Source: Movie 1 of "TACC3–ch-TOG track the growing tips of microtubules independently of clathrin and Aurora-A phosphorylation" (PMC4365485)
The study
The authors use live imaging, protein mutants and depletion in human cell lines to study where the protein TACC3, its binding partner ch-TOG and clathrin are found in interphase and mitosis, and how they relate to microtubules.

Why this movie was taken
It is part of the basic description of TACC3 in living cells. One interphase RPE1 cell (human retinal pigment epithelial line) transiently expresses GFP-TACC3 at low level (green). The line stably expresses a tagged end-binding protein that marks growing microtubule ends (red; the paper says EB3-tdTomato, the movie legend says EB1). Overlap looks yellow. Single merged panel, spinning disk confocal, 100x objective, both channels captured simultaneously by two cameras. One image per second for about 1 min; playback 10 frames per second. No clock or scale bar is visible in the frames supplied.

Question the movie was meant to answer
How is GFP-TACC3 distributed in an interphase cell, does it move, and how does its signal relate in space and time to the end-binding protein signal?

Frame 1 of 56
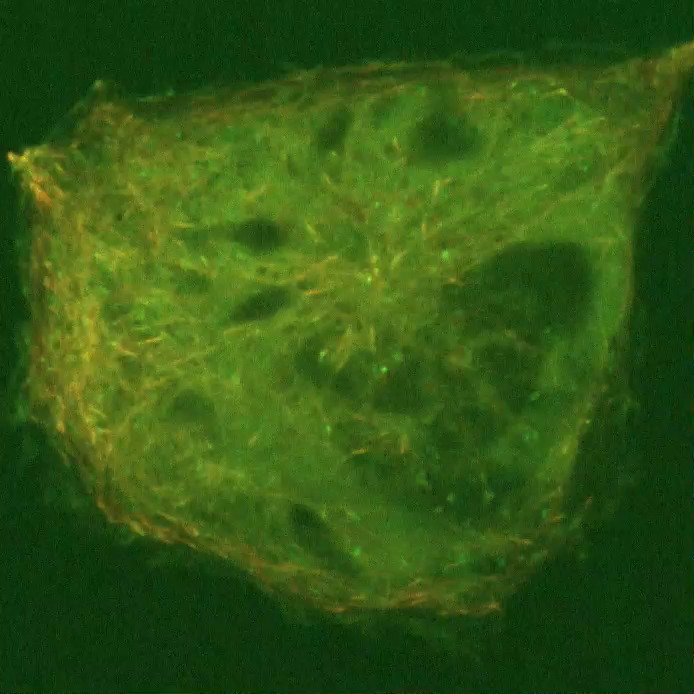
This interphase RPE1 cell keeps a microtubule array that is constantly rebuilt at its plus ends. Tubulin adds there, and the end-binding protein recognises the freshly added lattice, leaving a short comet that fades behind the tip as the lattice matures. TACC3 is best known from mitosis, where it works with clathrin and ch-TOG on spindle fibres. ch-TOG is a microtubule polymerase, so TACC3 that binds it in interphase could plausibly ride growing ends. The movie asks whether it does.

At the start the cell is well spread, with no spindle. End-binding comets fan out from a focus near the cell centre, probably the centrosome, and many lie along the margin, suggesting that microtubules bend and grow parallel to the edge. GFP-TACC3 is mostly a diffuse cytoplasmic pool, thinned over a large dark region that may include the nucleus and over smaller pockets that are probably vacuoles or other organelles. Above that pool, many short streaks carry both signals, consistent with TACC3 at growing ends, though the haze also adds some overlap. A few round TACC3 spots show little end-binding signal and may be a separate population. One still cannot show movement; tips should advance outward over the coming seconds.

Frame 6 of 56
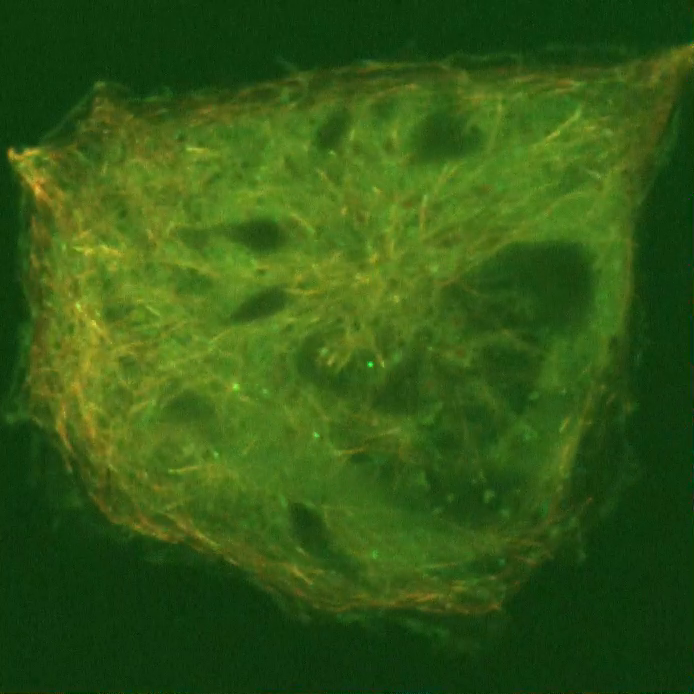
Microtubules keep growing at their plus ends, and over these 5 seconds TACC3 goes with them. The comets have rearranged throughout the cytoplasm while the dark pockets and the cell outline barely moved, so the tips are advancing rather than the cell drifting. One streak carrying both signals slides along the lower edge of an elongated pocket, away from the central focus, as expected for a growing plus end. That strengthens the earlier idea of TACC3 on growing ends, because the paired signal travels. TACC3 could be held there by ch-TOG, but this movie does not show ch-TOG. Near the left margin, some streaks look richer in TACC3 at their outer end and in end-binding protein behind. Comets growing the opposite way tend to show the same order, which a fixed camera offset could not produce, so TACC3 probably sits further forward.

The round TACC3 spots behave differently. The one below the focus shifts sideways within about 3 seconds, as far as a comet would grow in that time, and still has little end-binding signal; it does not follow the comet arriving beside it. Another brightens between the focus and the left margin, perhaps by entering the focal plane.

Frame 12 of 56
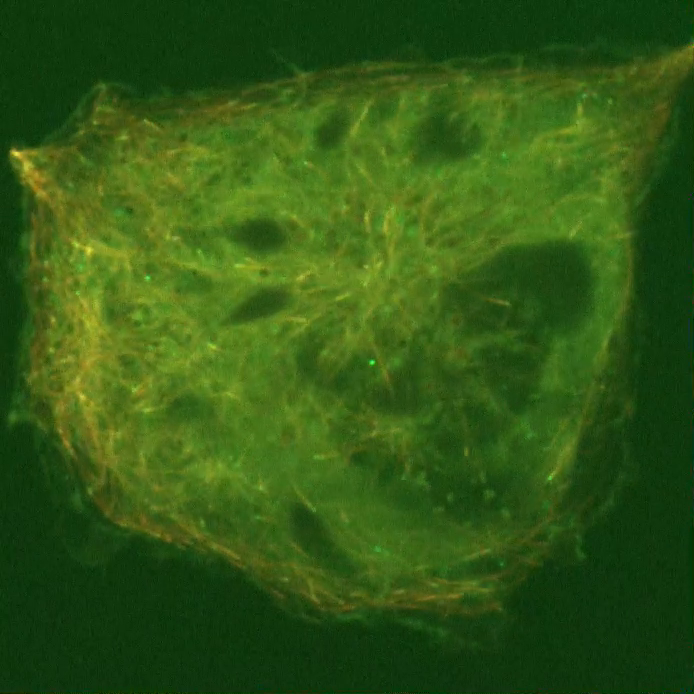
Microtubule ends keep advancing, and TACC3 travels with many of them. Several streaks moving from the central focus toward the left margin still show TACC3 at the outer end and end-binding protein behind. Comets growing in the other directions share this order on average, so camera offset does not explain it. It fits TACC3 sitting closer to the very tip, perhaps through ch-TOG, while end-binding protein covers the lattice just behind; in HeLa cells ch-TOG itself lies about 100 nm ahead of EB1 [PMC3520847].

A comet growing down past the long-lived spot below the focus shows what happens as growth ends. Its tip is bright in both proteins while it advances, then its advance stops at about 10 s and the front loses TACC3, leaving a streak dominated by end-binding protein. Another new comet over the dark region has an end-binding-rich body with some TACC3 at its front.

The round TACC3 spots are not one stable population. The one below the focus now stays nearly fixed while that comet grows beside it, but the spot that brightened earlier breaks into fainter patches within about a second and fades, and others appear near the left margin. Dispersal or movement out of focus could explain the loss.

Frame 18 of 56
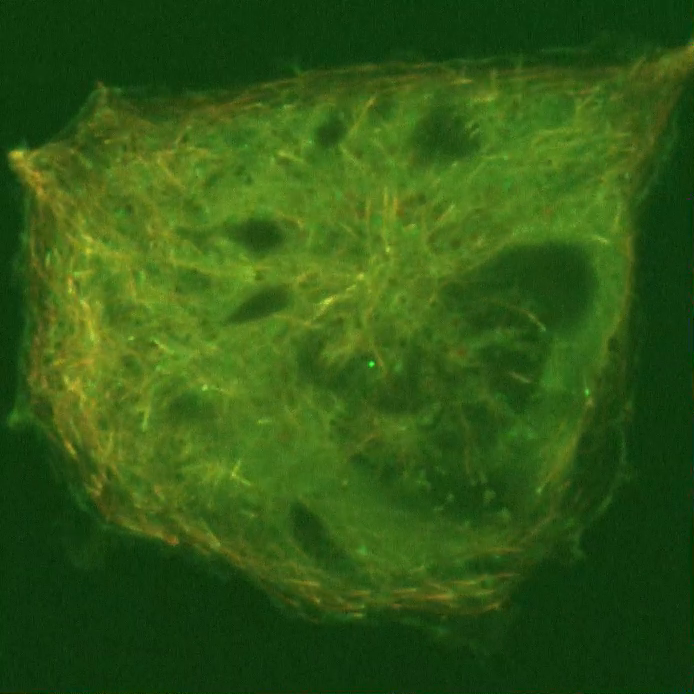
Microtubule ends keep growing through the whole array, and TACC3 leads on comets heading in every direction. The comet over the dark region advances toward the nearest (right-hand) margin with its front increasingly rich in TACC3, opposite in direction to the left-going comets that show the same order. Beside the lower elongated pocket, another streak creeps away from the focus with TACC3 toward its outer end. Averaged over about 55 moving comets in these seconds, TACC3 sits slightly forward of end-binding protein whichever way they grow, so a fixed camera offset is not the cause. A second comet starts over the dark region at the end of the interval.

The round TACC3 spots remain mixed. The one below the focus is almost stationary and the left-hand one fades. The one that appears beside the right margin is different: from about 14 s it travels along the margin at about the pace of a growing comet, trailing a faint streak. It is probably a plus end unusually rich in TACC3 and poor in end-binding signal, though a transported cluster would look similar. Round spots are therefore not all held off growing ends.

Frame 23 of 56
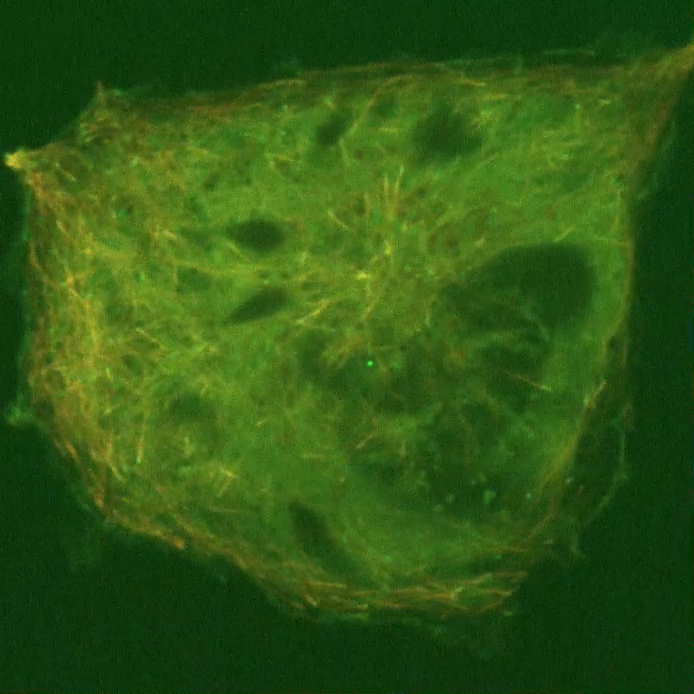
Microtubules keep polymerising in several directions, and TACC3 continues to travel with their growing ends. Above the focus, a group of nearly parallel comets carries both signals steadily outward, as expected for neighbouring plus ends growing from a common organising centre. Near the left margin, a streak advances toward the lower edge with a small TACC3-rich front. Over the dark region, the first comet fades after its run toward the right margin, and the second, a separate microtubule, takes over: its body is mostly end-binding protein but its advancing front carries both proteins. TACC3 thus still tends to lie ahead, in comets growing in all directions.

The round TACC3 spot below the focus stays nearly still while the comet beside it disappears, so it does not depend on that growing end. The moving TACC3 spot at the right margin slows to a halt as a comet grows past it the opposite way, and it then fades over the last two seconds, leaving that end-binding-rich comet. If it marked a plus end, the loss of TACC3 fits growth stopping, though it may have dispersed or left focus. The diffuse TACC3 pool is essentially unchanged and could supply new tips.

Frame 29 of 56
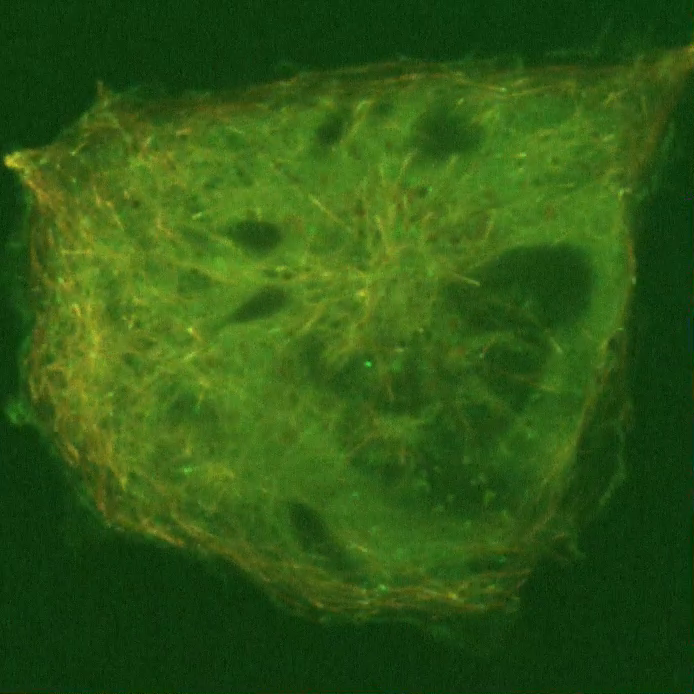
Microtubules keep extending from the central focus, and TACC3 still travels at many of the growing ends. The comet above and to the left of the focus advances steadily and keeps both signals, so this looks like sustained association with one tip rather than chance overlap. Below the lower elongated pocket, leftward-growing comets briefly carry TACC3-rich outer ends. A new comet growing the opposite way, toward the large dark region, also looks somewhat TACC3-rich at its front. Across the roughly 50 comets moving in this interval the same order holds in every direction, so it belongs to the tips and not to the cameras.

The second comet followed across the dark region slows, stops and then dims. Stopping before it fades suggests that its microtubule paused, since end-binding comets are lost when growth stops; leaving focus could add to the loss.

The TACC3 spot below the focus remains almost stationary, while others appear near the lower-left and bottom margins, one of the latter among end-binding streaks. The stationary spot persists as nearby tips turn over, consistent with TACC3 held in a separate cluster, of unknown nature.

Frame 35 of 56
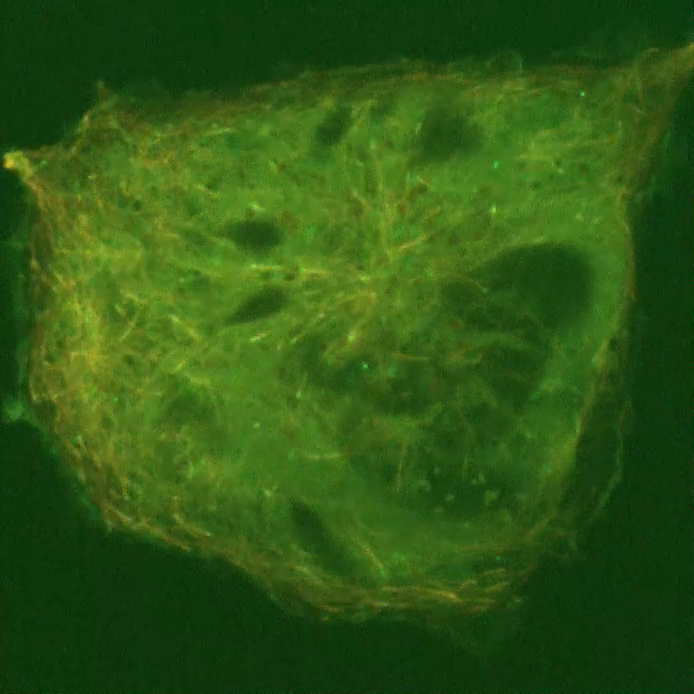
Microtubules keep adding tubulin at their plus ends, and TACC3 continues to mark many of them as old comets disappear and new ones replace them. Along the track between the two elongated pockets, a comet with strong signal from both proteins brightens in the last few seconds. Below the lower pocket, another streak is richest in TACC3 at its end away from the focus. Below and left of the focus, a downward-pointing streak also carries TACC3 toward its outer end. The streak creeping downward through the large dim area has an end-binding-rich body, yet its front also brightens in TACC3 once it advances. Comets in every direction again share this order on average.

The comet pointing into the large dark region has largely faded, suggesting paused growth, shrinkage or loss of focus. The TACC3 spot below the focus shifts only slightly and dims. One lower-left spot and the bottom-margin spot fade, while another lower-left spot nearer the margin persists; a spot appears at the edge of the dark region for about four seconds, and new ones appear toward the upper right. The brief spots could be small clusters passing through the focal plane, unlike the longer-lived ones.

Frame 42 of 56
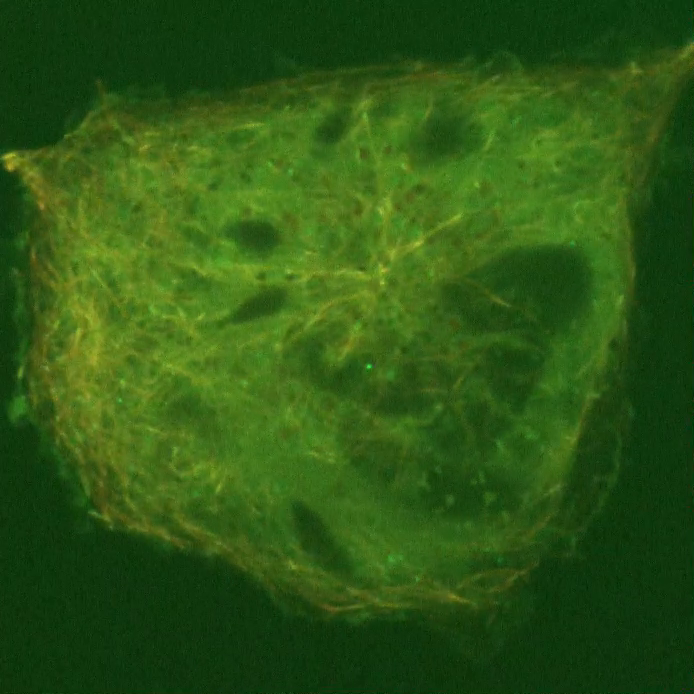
Microtubules are growing out strongly from the central focus, and TACC3 stays with many of their tips. A compact spot rich in both proteins flares at the focus at about 36-37 s and holds its position, which suggests an organising site rather than an advancing tip. By 41 s its TACC3 excess has fallen by about half and its end-binding excess by about a third, and it has resolved into a short row of dots. TACC3 may gather briefly at the centrosome, but a burst of crowded new plus ends or a slight focus change could give the same picture. Up and to the right of the focus, streaks carrying both proteins extend farther outward.

A comet is again moving across the large dark region toward the right margin. This could be a new microtubule or regrowth of the one that had faded. Its body is mostly end-binding protein and its front looks richer in TACC3, the order shared on average by comets in every direction. The bright comet between the elongated pockets fades within a few seconds.

The long-lived TACC3 spot below the focus barely moves and brightens, with little end-binding signal. The upper-right spots are lost while others appear at the edge of the dark region and near the bottom margin, so most other clusters remain transient.

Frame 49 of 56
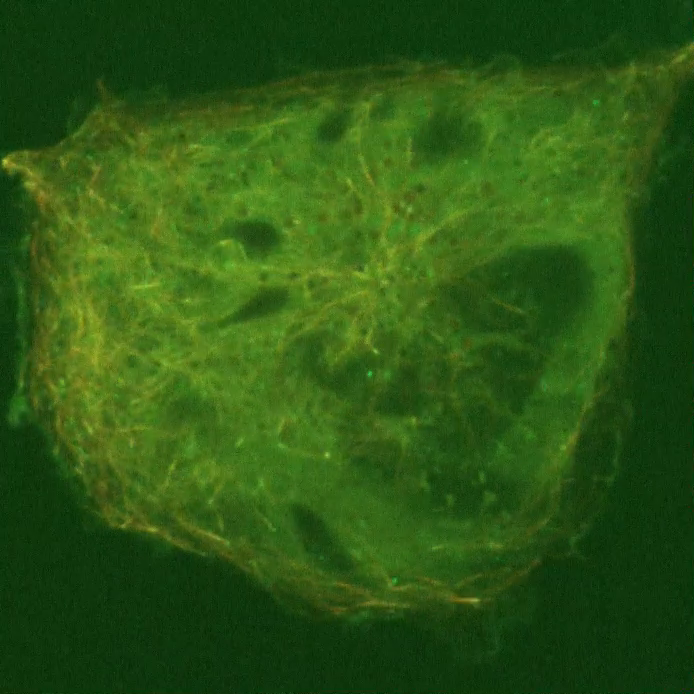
Microtubules go on growing, and one now shows how the array bends around obstacles. Beside the upper elongated pocket a curved track brightens over the last two seconds, one limb rising along the pocket's edge and a paired comet at its far end pointing away from the pocket. The whole arch lights up faster than one tip could have grown it, so an already bent microtubule probably came into focus or was shifted there, or two tips follow the same path. The pocket may cause the bend, and TACC3 is present on both limbs. A straighter comet nearer the left margin also advances leftward with both proteins, and another extends up and away from the focus, with strong end-binding signal. Averaged over moving comets TACC3 still lies slightly ahead, least clearly in those growing toward the right margin.

The bright paired spots at the focus become less distinct although comets still radiate from it. That weakens the idea of a steady TACC3 concentration at the centrosome, unless it shifted slightly in depth.

The long-lived TACC3 spot drifts a little farther below the focus as a comet tip comes close to it, again showing little end-binding signal itself. A new TACC3 spot appears near the upper-right margin, and the one at the edge of the dark region is lost.

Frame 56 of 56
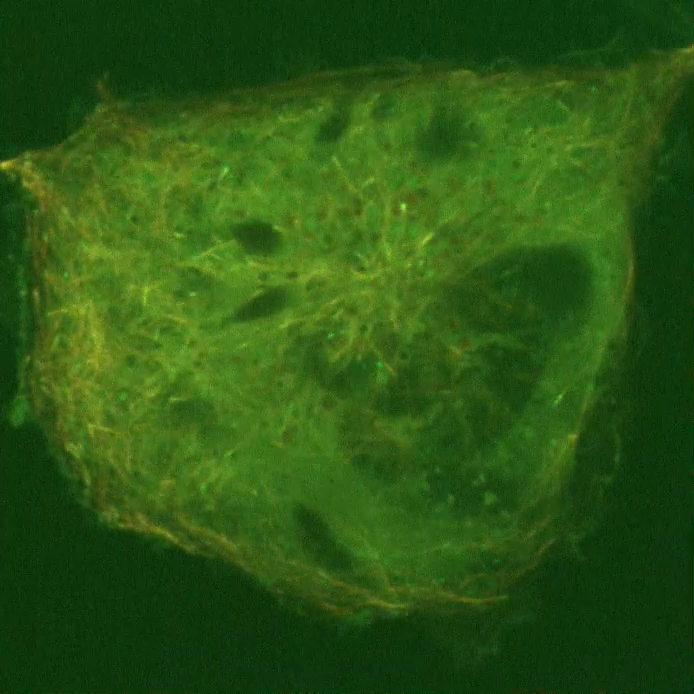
Microtubules keep growing to the end of the movie, and TACC3 stays with a tip that leaves a bend behind it. The comet beside the upper elongated pocket moves off and its leading part straightens within about four seconds, carrying both signals until it fades, but the kink at the pocket's edge remains. The pocket's border is drawn out to a point at the kink, so microtubule and organelle may be pressing on each other, though no force is shown. Below the focus, another paired comet creeps down past the long-lived TACC3 spot, with its front TACC3-rich at first, less clearly later. Across moving comets TACC3 still leads slightly on average, but not in those growing toward the right margin.

The long-lived spot briefly fades, returns displaced toward the passing comet's shaft, then ends fainter and closer to the focus, so it is not carried outward with the tip. A dimmer body lies next to it by the end, a neighbour that was already there and not a fragment. New TACC3 spots appear above the upper pocket and inside the right margin, while the upper-right and bottom-margin ones vanish.

Over the minute, TACC3 therefore occupies a diffuse pool, many moving plus ends and scattered clusters. ch-TOG could link it to tips, but testing that needs depletion or binding mutants.

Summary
Microtubules in this interphase cell grow outward from a central focus, probably the centrosome. End-binding protein marks fresh lattice behind each growing tip, so a comet lasts only while growth continues. From the start (0 s), GFP-TACC3 forms a diffuse cytoplasmic pool, with extra signal on many comets. By 5 s a streak carrying both proteins had moved outward while the cell outline barely changed. Paired movement recurred in several directions through 55 s, including a tip on a bent microtubule beside an organelle-like pocket (about 47 s) that then moved off, leaving the kink behind. Comets faded and were replaced throughout; one lost TACC3 at its front after it stopped advancing (about 10 s) and another stopped before it dimmed (about 25 s), consistent with growth pausing. A compact spot rich in both proteins flared at the focus at 36-37 s and had faded markedly by 41-45 s. Most separate TACC3 spots came and went, but one at the right margin travelled at comet pace (14-20 s), and one below the focus lasted the whole minute. The diffuse pool probably exchanges with tips, but exchange was not measured.

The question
The movie answers most of this. TACC3 has a diffuse pool, discrete spots, and signal on many growing microtubule ends that moves with them (frames 6, 29, 49 and 56). Its signal also sits slightly forward of the end-binding signal. Averaged over about 200 moving comets, this holds whether they grow left, right, up or down, while stationary structures line up between the channels, so a camera offset is not the cause. The order is not visible on every comet, and it shrinks late in the movie, vanishing in right-growing comets after about 49 s, while end-binding signal bleaches by roughly a fifth and TACC3 hardly at all. This agrees with ch-TOG lying about 100 nm ahead of EB1 in HeLa cells [PMC3520847] and with TACC3 and the ch-TOG homologue XMAP215 sharing the extreme plus end in Xenopus growth cones [PMC5312526]. The distance itself is not reliable here, because there is no scale bar and the compressed merge partly mixes fine detail between channels. One-second sampling cannot show which protein arrives or leaves first, and nothing here shows what recruits TACC3.

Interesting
First, the TACC3 spot below the focus persists through the movie with little end-binding signal. It jumps sideways in the first 5 s, then holds nearly still for over 20 s while comets pass, wanders a little, and is displaced and dims near the end. It could be a TACC3 assembly, an organelle-bound pool or an overexpression aggregate. Its persistence is fairly certain, its identity unknown. A group of dim bodies near the lower right margin also stays put, but these show in both channels and so are not specific TACC3 clusters. Photobleaching recovery, endogenous tagging and ch-TOG or clathrin co-labelling would help.

Second, comets along the cell margin are slightly richer in end-binding protein relative to TACC3 than interior comets, by about 9% (95% range 4-14%) after local background is removed. Tips bending along the edge may hold less TACC3, but compression and imperfect background removal in thin cytoplasm could contribute, so confidence is modest. Raw two-camera data and a free-GFP control would test this.

Third, the right-margin spot (14-20 s) trails a faint streak, moves at comet pace, slows to a halt as an oncoming comet passes, and then fades. It may be a plus end with unusually high TACC3 and little end-binding protein, which would mean the two proteins can vary independently at tips. One example, with a transported cluster as an alternative, makes confidence low. Per-comet ratios followed until growth stops, with a microtubule label, would distinguish these.

